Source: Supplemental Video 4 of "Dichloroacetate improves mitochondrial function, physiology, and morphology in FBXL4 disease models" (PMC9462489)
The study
The authors use C. elegans, zebrafish larvae and human fibroblasts to model the mitochondrial disease caused by loss of FBXL4, and test candidate drugs in them. The worm model is the deletion strain fbxl-1(ok3741), which is compared with wild-type N2 worms.

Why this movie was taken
It is the wild-type (N2) recording from the swimming assay; a separate movie shows the mutant. Five worms on day 1 of adulthood are placed in a drop of liquid medium on a glass slide and filmed under a dissecting microscope. It is a single panel in transmitted light, with no fluorescent marker. No drug treatment is mentioned for this movie. In the assay, activity was recorded for 1 minute and the pixel change from all five worms together was measured with ZebraLab software. No clock or scale bar is visible in the frames supplied, and the frame interval and playback speed are not stated. The text at the top left is a video-software watermark.

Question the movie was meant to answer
How do wild-type adult worms move in liquid, and how much, as a reference for comparison with the mutant strain?

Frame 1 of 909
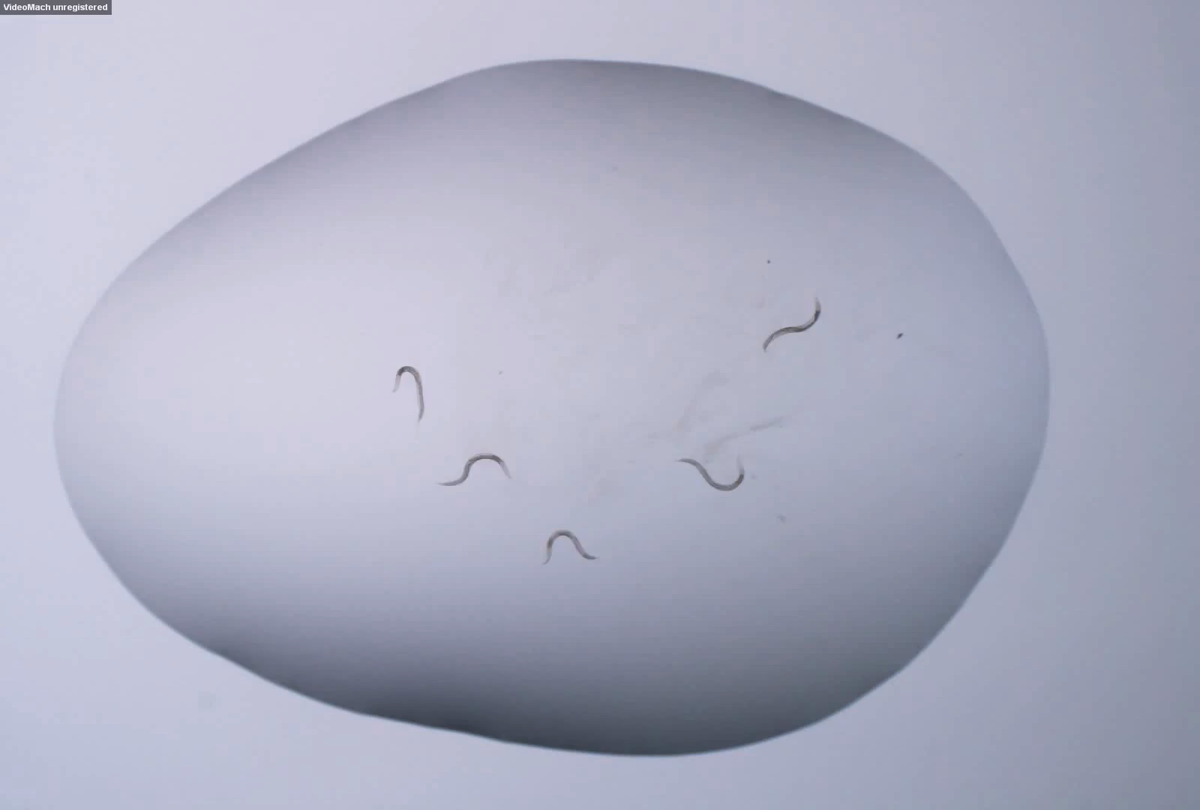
Five wild-type adults are suspended in liquid, where C. elegans normally swims by thrashing: the whole body bends alternately to the dorsal and ventral side, faster and with a longer wavelength than when crawling on agar. From other work, 95 body-wall muscle cells in four lengthwise strips produce these bends. Cholinergic motor neurons contract one side while GABAergic neurons relax the opposite side, stretch feedback helps pass the bend along the body, and the pressurised body and elastic cuticle resist and restore shape. Each cycle costs ATP for myosin, calcium pumping and neuronal ion gradients, much of it supplied by mitochondria. Sustained swimming is therefore a whole-animal readout of neuromuscular and energetic capacity, though not a specific mitochondrial test. These N2 animals set the reference for worms lacking fbxl-1, the FBXL4 counterpart.

All five worms are bent, so none is lying straight and slack. Some are curved into a hook or a single deep arch and others into an S, as expected if each animal runs its own rhythm and has been caught at a different phase. The smooth curves fit muscle contracting on one side at a time. One still cannot prove movement or give a rate; later postures must show whether these bends reverse.

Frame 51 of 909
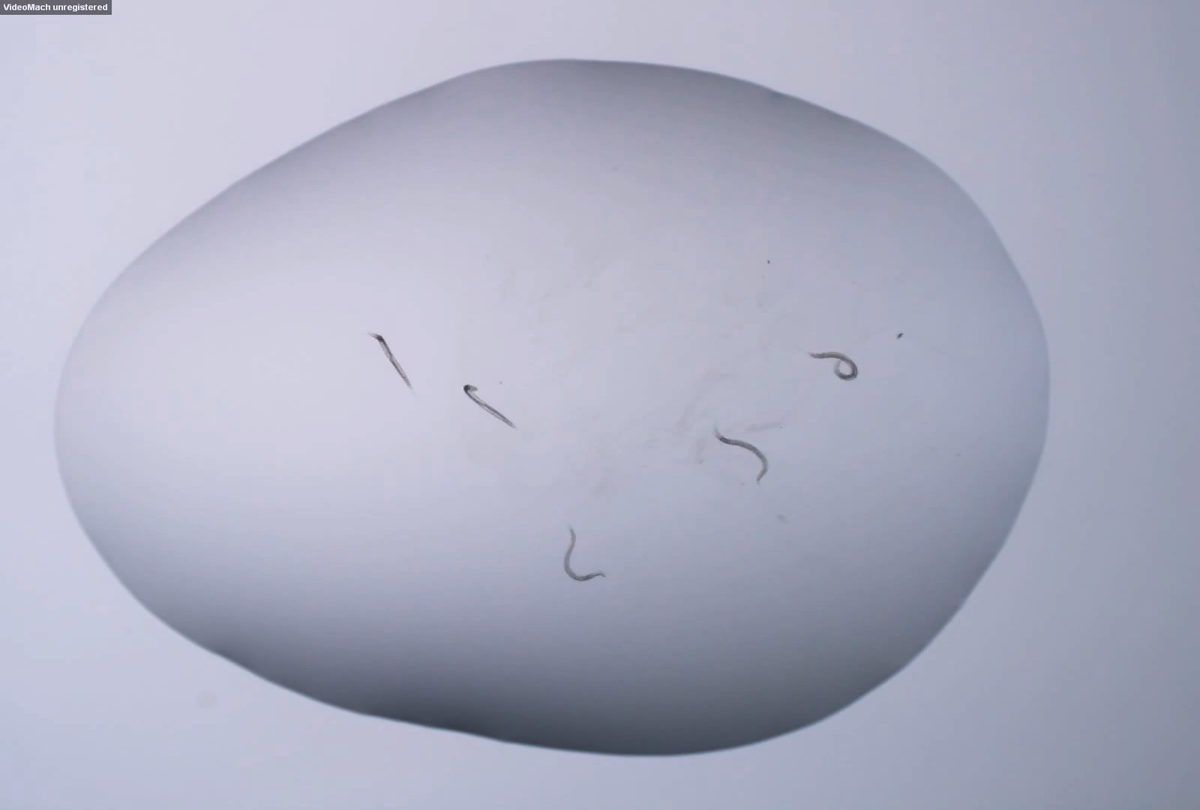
The worms are actively thrashing: motor output switches between dorsal and ventral muscle roughly every four frames, so a full beat takes about seven to eight frames. The lowest animal goes from a deep arch to the opposite cup within four frames, and over the interval it also closes one end into a loop and opens again. Passive recoil of the cuticle could straighten a body but not drive it into a deep bend on the other side, so fresh contraction is needed each time.

The worm to the right of centre hooks one way and then the other on every half-beat, then curls into a tight loop and reopens, so it is beating and not holding a one-sided turn. The two leftmost worms now look straighter, with a dark, hooked end. The outermost holds this look for several frames while its dark end flickers, so it has probably rolled until its bends point toward the viewer; this need not mean less contraction.

All five shift by less than a body length, so most of the visible activity is bending rather than travel. If the 909 frames span the one-minute assay, the beat is about two per second, as expected for wild-type adults.

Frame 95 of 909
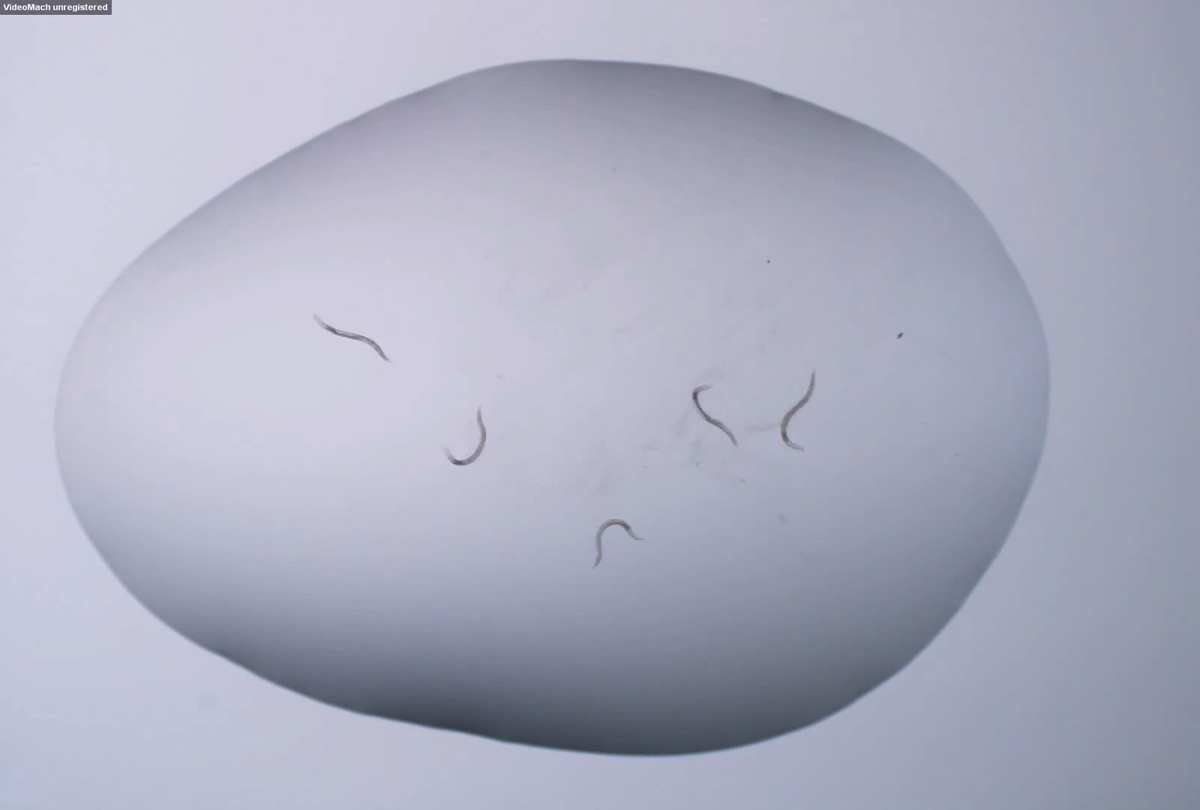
Three worms now coil one end tightly and come out on a new heading, while the ordinary thrash continues before and after. The rightmost worm opens its loop and within about a beat lies tilted by some 65 degrees, then steepens further as its bends keep reversing. The lowest worm and the second from the left each close into a loop for only a few frames and reopen on an axis steeply across the old one. This resembles an omega turn, probably a brief excess of contraction on one side followed by normal alternation.

The worm right of centre looks straight for four to five beats, yet its apparent length keeps pulsing and one end repeatedly turns short and dark. A mid-stroke pause would last only a frame or two, so it has probably rolled, with its beat now pointing toward the viewer. Its hooks later return on alternate sides, so the beating never stopped. In other work, a freely swimming wild-type worm slowly rotates the plane of its beat in just this way (PMC6040744).

All five stay within a body length of where the interval began, and none has gone slack, so there is no sign of fatigue yet.

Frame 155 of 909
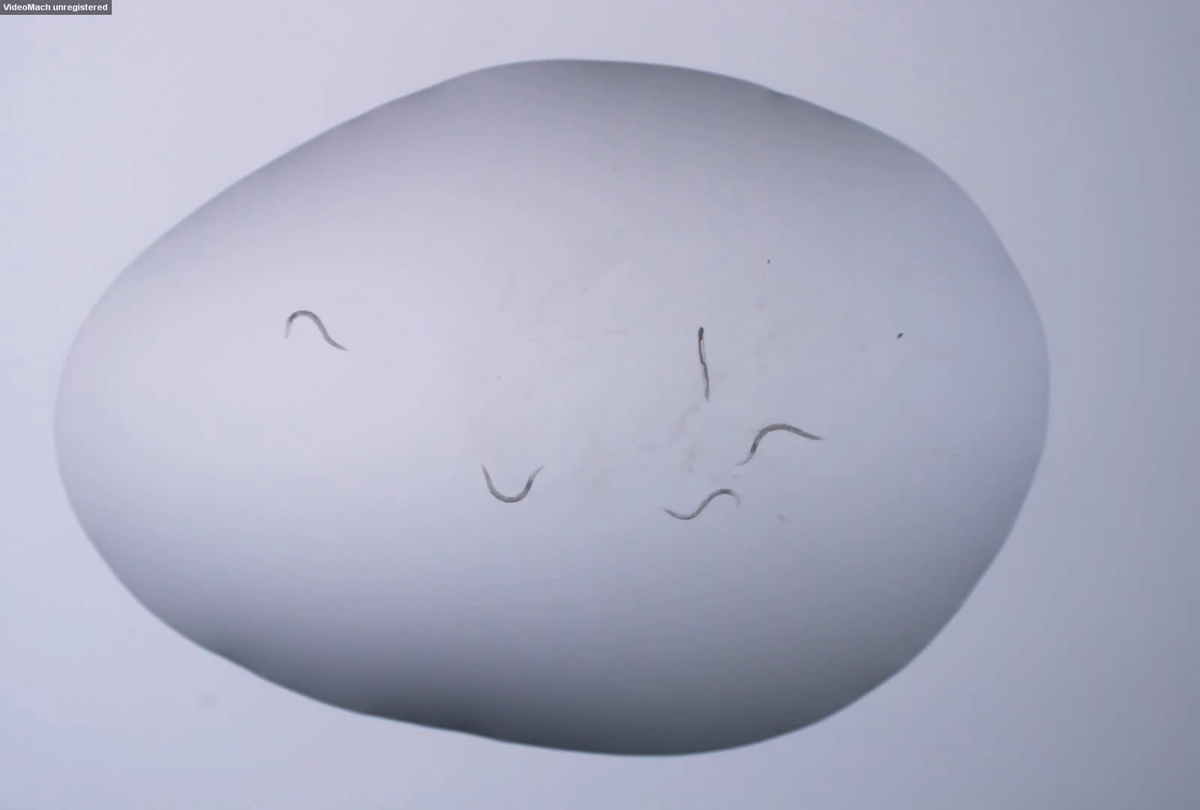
The worms keep thrashing, and the bending carries them through the liquid. The lowest animal shifts about one body length, while the other four move shorter distances in differing directions. A common current would tend to carry them together, so they are probably propelling themselves. At this scale viscosity dominates and a worm cannot coast, so thrust needs bends that pass along the body. They do: each bend starts at one end and travels to the other, with a wavelength of roughly 1.3 body lengths, and the worms move toward the end where bends begin.

The second worm from the left coils tightly early on and comes out steeply across its former axis. The rightmost worm does the same later, closing into a ring and reopening on a tilted axis. The lowest worm and the leftmost each appear for several views as a straight body whose length pulses and whose one end darkens, which fits a partial roll better than a mid-stroke instant or slackness. The worm right of centre reverses its hook, then stays straight for about two beats with a flickering dark end, again supporting continued beating out of plane. None shows sustained slowing or paralysis.

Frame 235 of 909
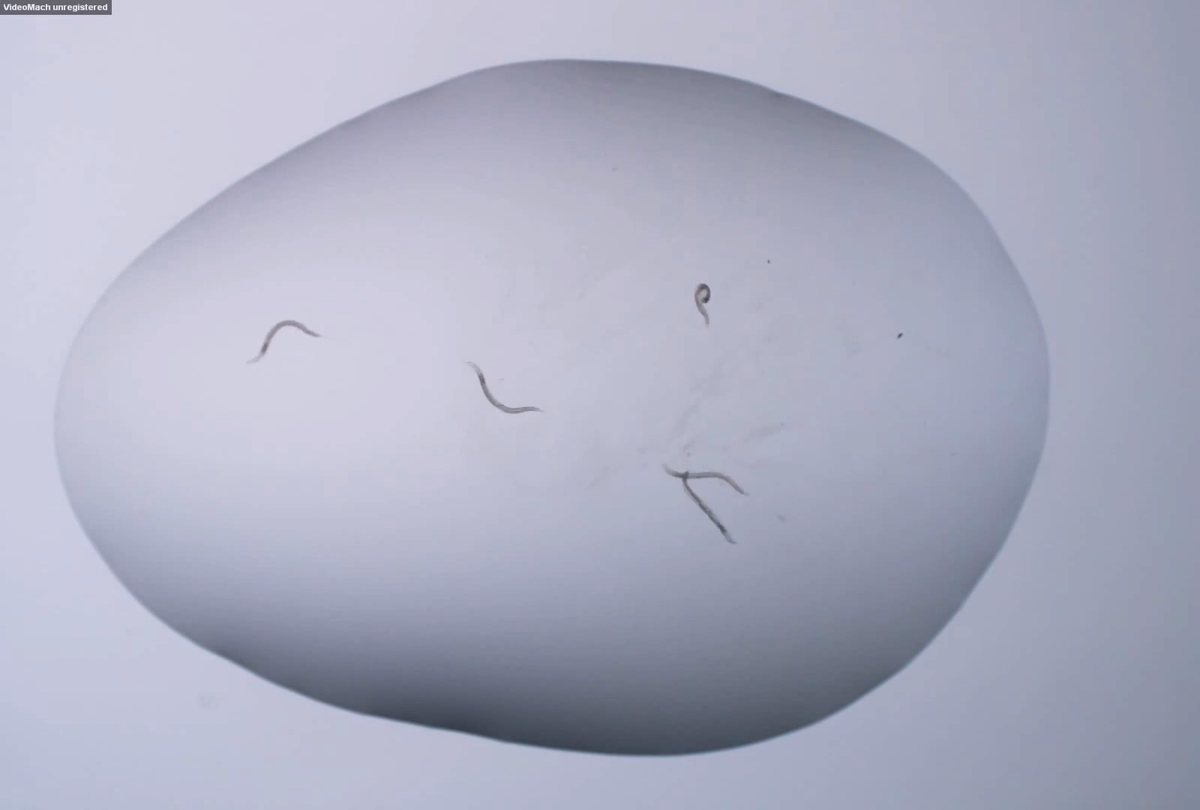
The thrashing circuit keeps running, and the two lower right worms now continue to bend while touching or overlapping. They come to lie almost parallel, then overlap at their ends or cross for many beats. Each keeps its own curve: one closes an end into a ring while the other lies in an S, and later it is the other that coils. Contact has not stopped either one, and their unlike shapes give no sign that they have fallen into step, as packed swimmers can in other work. They could be crossing at different depths, and their overlap would slightly lower the pooled pixel change without meaning less muscle work.

The second worm from the left turns its long axis and moves about 0.9 of a body length, alternating its bends throughout, so bending again yields travel. The worm right of centre reverses its hook on every half-beat, then becomes a straight rod for about three beats, lengthening and shortening with a dark end each time, before it curls into a tight loop. It has probably rolled edge-on and kept beating. The leftmost worm alternates between U and arch near its starting place and briefly coils. None shows fatigue.

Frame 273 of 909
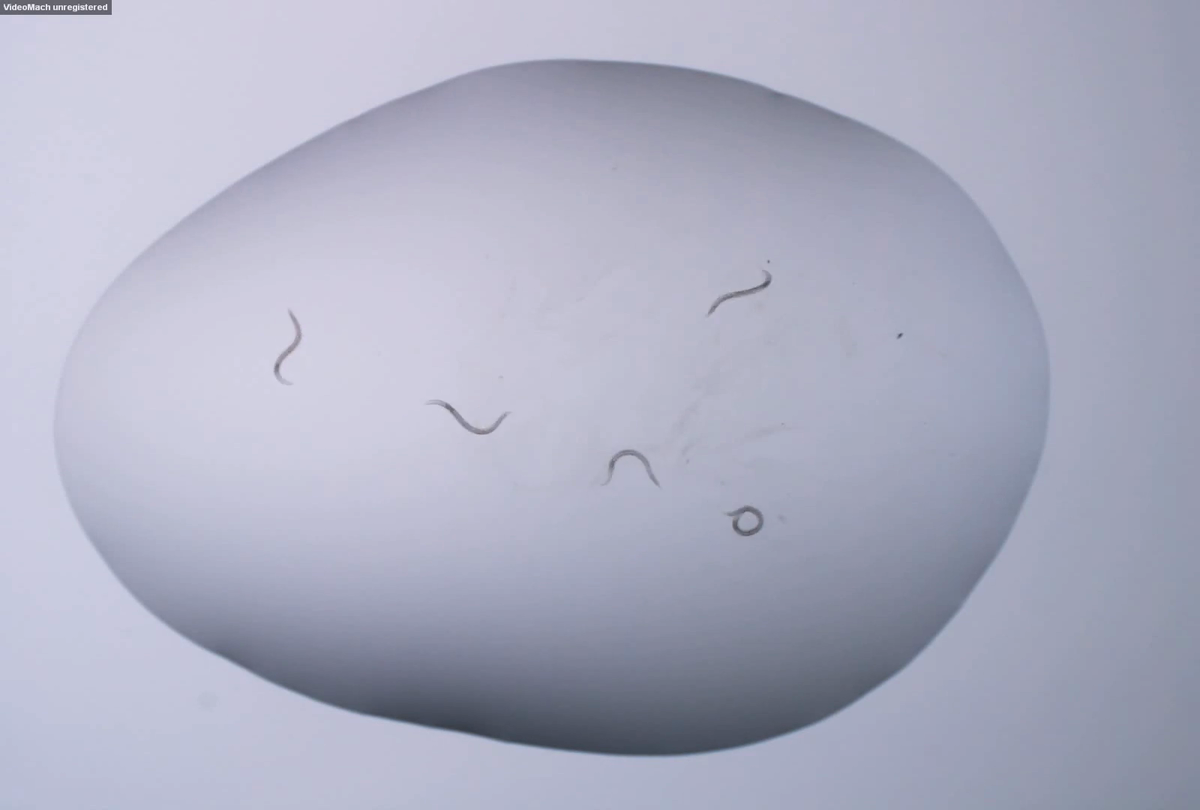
The swimming circuit again adds very deep, one-sided bends to the ordinary thrash, and two of them accompany a change of heading. The leftmost worm goes from a shallow S into a tight loop lasting about a beat, then reopens as an S lying roughly at right angles to its former axis. The worm right of centre opens from its own coil, seen partly edge-on as a dark knot, and now lies nearly horizontal where it had been upright. These resemble omega turns, which in other work use head and neck motor neurons such as SMD and RIV to bias contraction, usually ventrally. The ventral side cannot be identified here.

The two touching worms separate, passing through nearly straight, parallel postures as they move apart in opposite directions. Both bend strongly again once clear, so contact left no visible impairment. The lower one coils, opens into a C, then closes into a ring. Repeated coiling probably reflects strong one-sided contraction rather than cramp, because it reopens between coils.

The second worm from the left also loops, then reverses its curvature. All five animals remain active, with no visible fatigue.

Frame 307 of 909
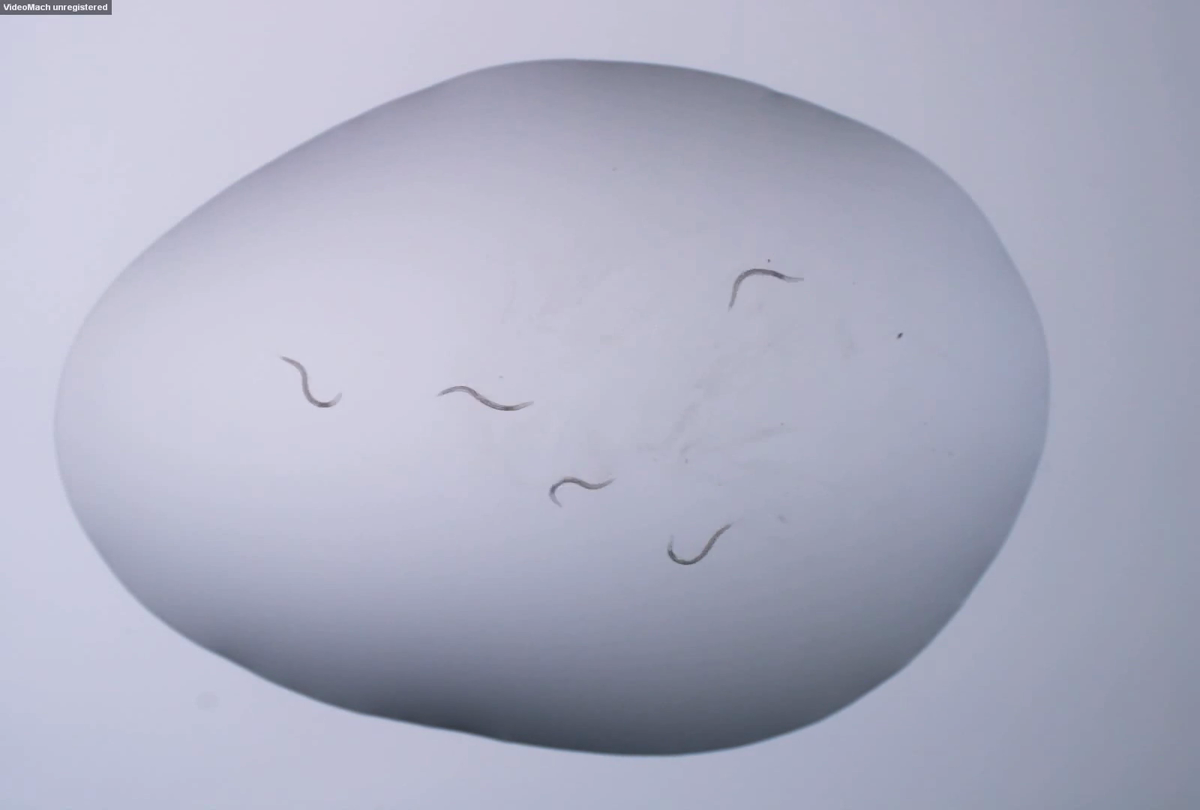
The worms keep thrashing, and three of them now also roll, so the plane of their beat turns toward the viewer. The lowest worm opens from its ring into an S, then for about a beat looks like a straight rod with one dark end, and comes out as a deep hook. Its neighbour to the upper left and the worm right of centre pass through similar rod-like stages lasting one beat or a little more, with the length pulsing. Dorsal and ventral muscles bend the body in one plane, and in liquid nothing holds a worm on its side as a moist agar surface does. The dark tip is probably body curving along the line of sight, where light crosses more tissue. Such rolls would lower the measured pixel change without less muscle work.

The second worm from the left curls one end into a closed loop, opens through a narrow U and is straight again within about three frames of the U. The leftmost worm makes deep hooks on alternate sides and gradually tilts its axis by about 55 degrees without closing a loop, so unequal strokes may be enough to steer it. The two lower worms each shift roughly half a body length. No worm shows sustained weakening.

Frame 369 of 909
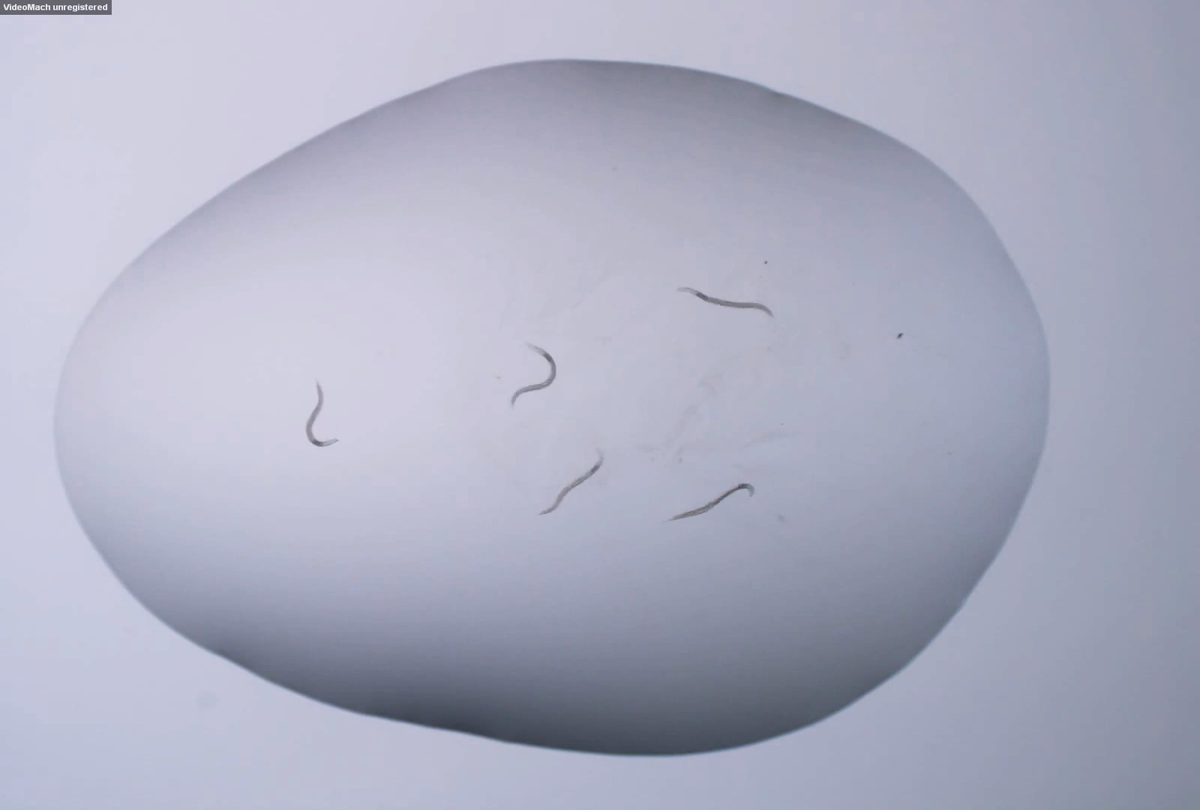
The body-wall motor circuit keeps producing deep bends, and these now concentrate at one end while the rest of the body stays straighter. The leftmost worm, the second from the left and the lowest each curl one end into a tight loop, then soon appear as a short or straight body with a dark end. This sequence supports the earlier roll interpretation: the dark end is probably the still-curled part seen edge-on. The strongly curling end is usually also where each bend starts before passing along the body, and the worm moves toward it. In other work, bending in forward swimmers is strongest near the head, so this end is most likely the head.

The second worm from the left reopens with its long axis turned steeply from its former one, another turn-like reorientation; the leftmost also reopens steeply tilted. Several worms shift by roughly half a body length. Three worms now look nearly straight, yet two of them, the worm right of centre and the lower middle one, were looped only a few frames before. That fits rapid release of one-sided contraction, not slackness. Activity remains vigorous in all five.

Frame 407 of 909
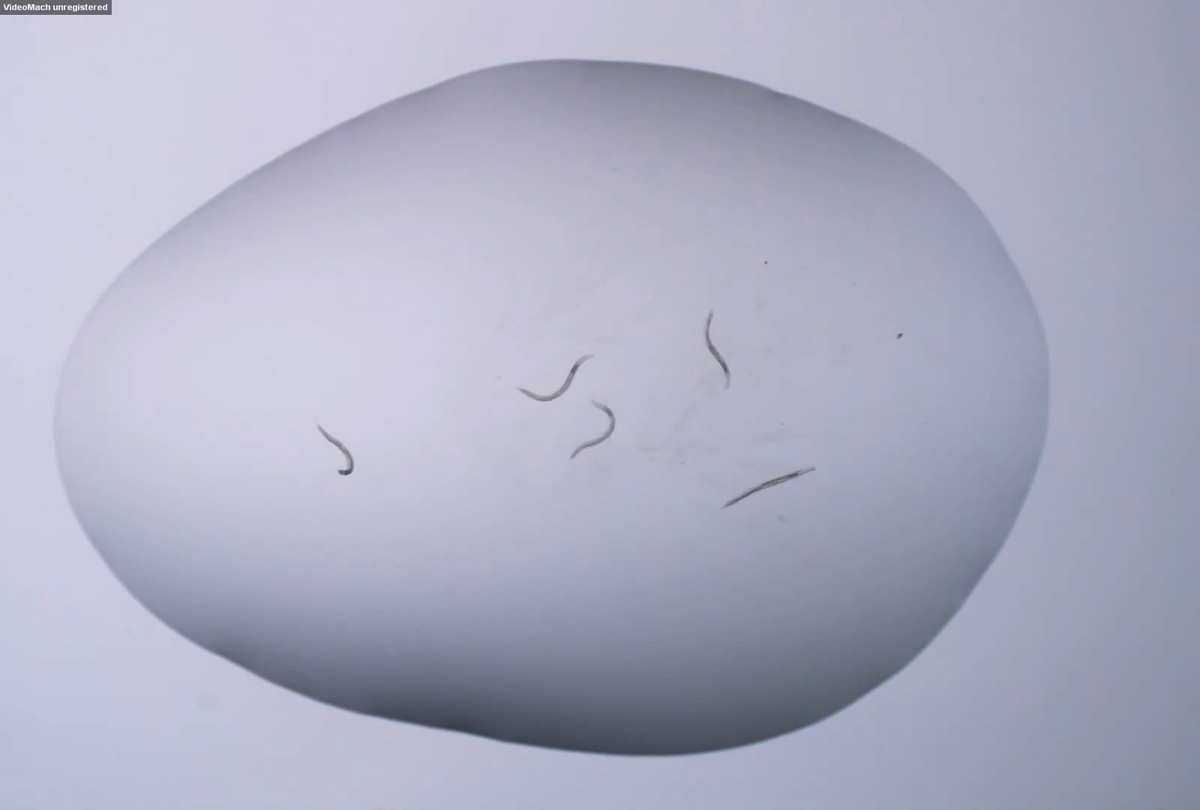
The swimmers are now changing heading in two ways, without interrupting the thrash. The second worm from the left reverses its bend, curls one end into a tight loop, then reopens with its long axis nearly horizontal instead of steep. This is another omega-like turn, probably from a brief surge of one-sided contraction. The upper right worm swings its axis just as far without closing a loop: it passes through bows, S-shapes and deep Cs over several beats, so unequal dorsal and ventral strokes, or a roll, may be enough to steer it.

Straight postures still have two readings. The lower middle worm becomes a shortened rod with a dark tip just before a deep hook, favouring an edge-on bend. The lowest worm ends straight at nearly full length; a mid-stroke handover could do this, but its hooked end was dark and foreshortened a few frames before, so it too may be turning edge-on. These two and the leftmost each travel roughly half a body length in different directions, supporting self-propulsion. None is visibly weakening.

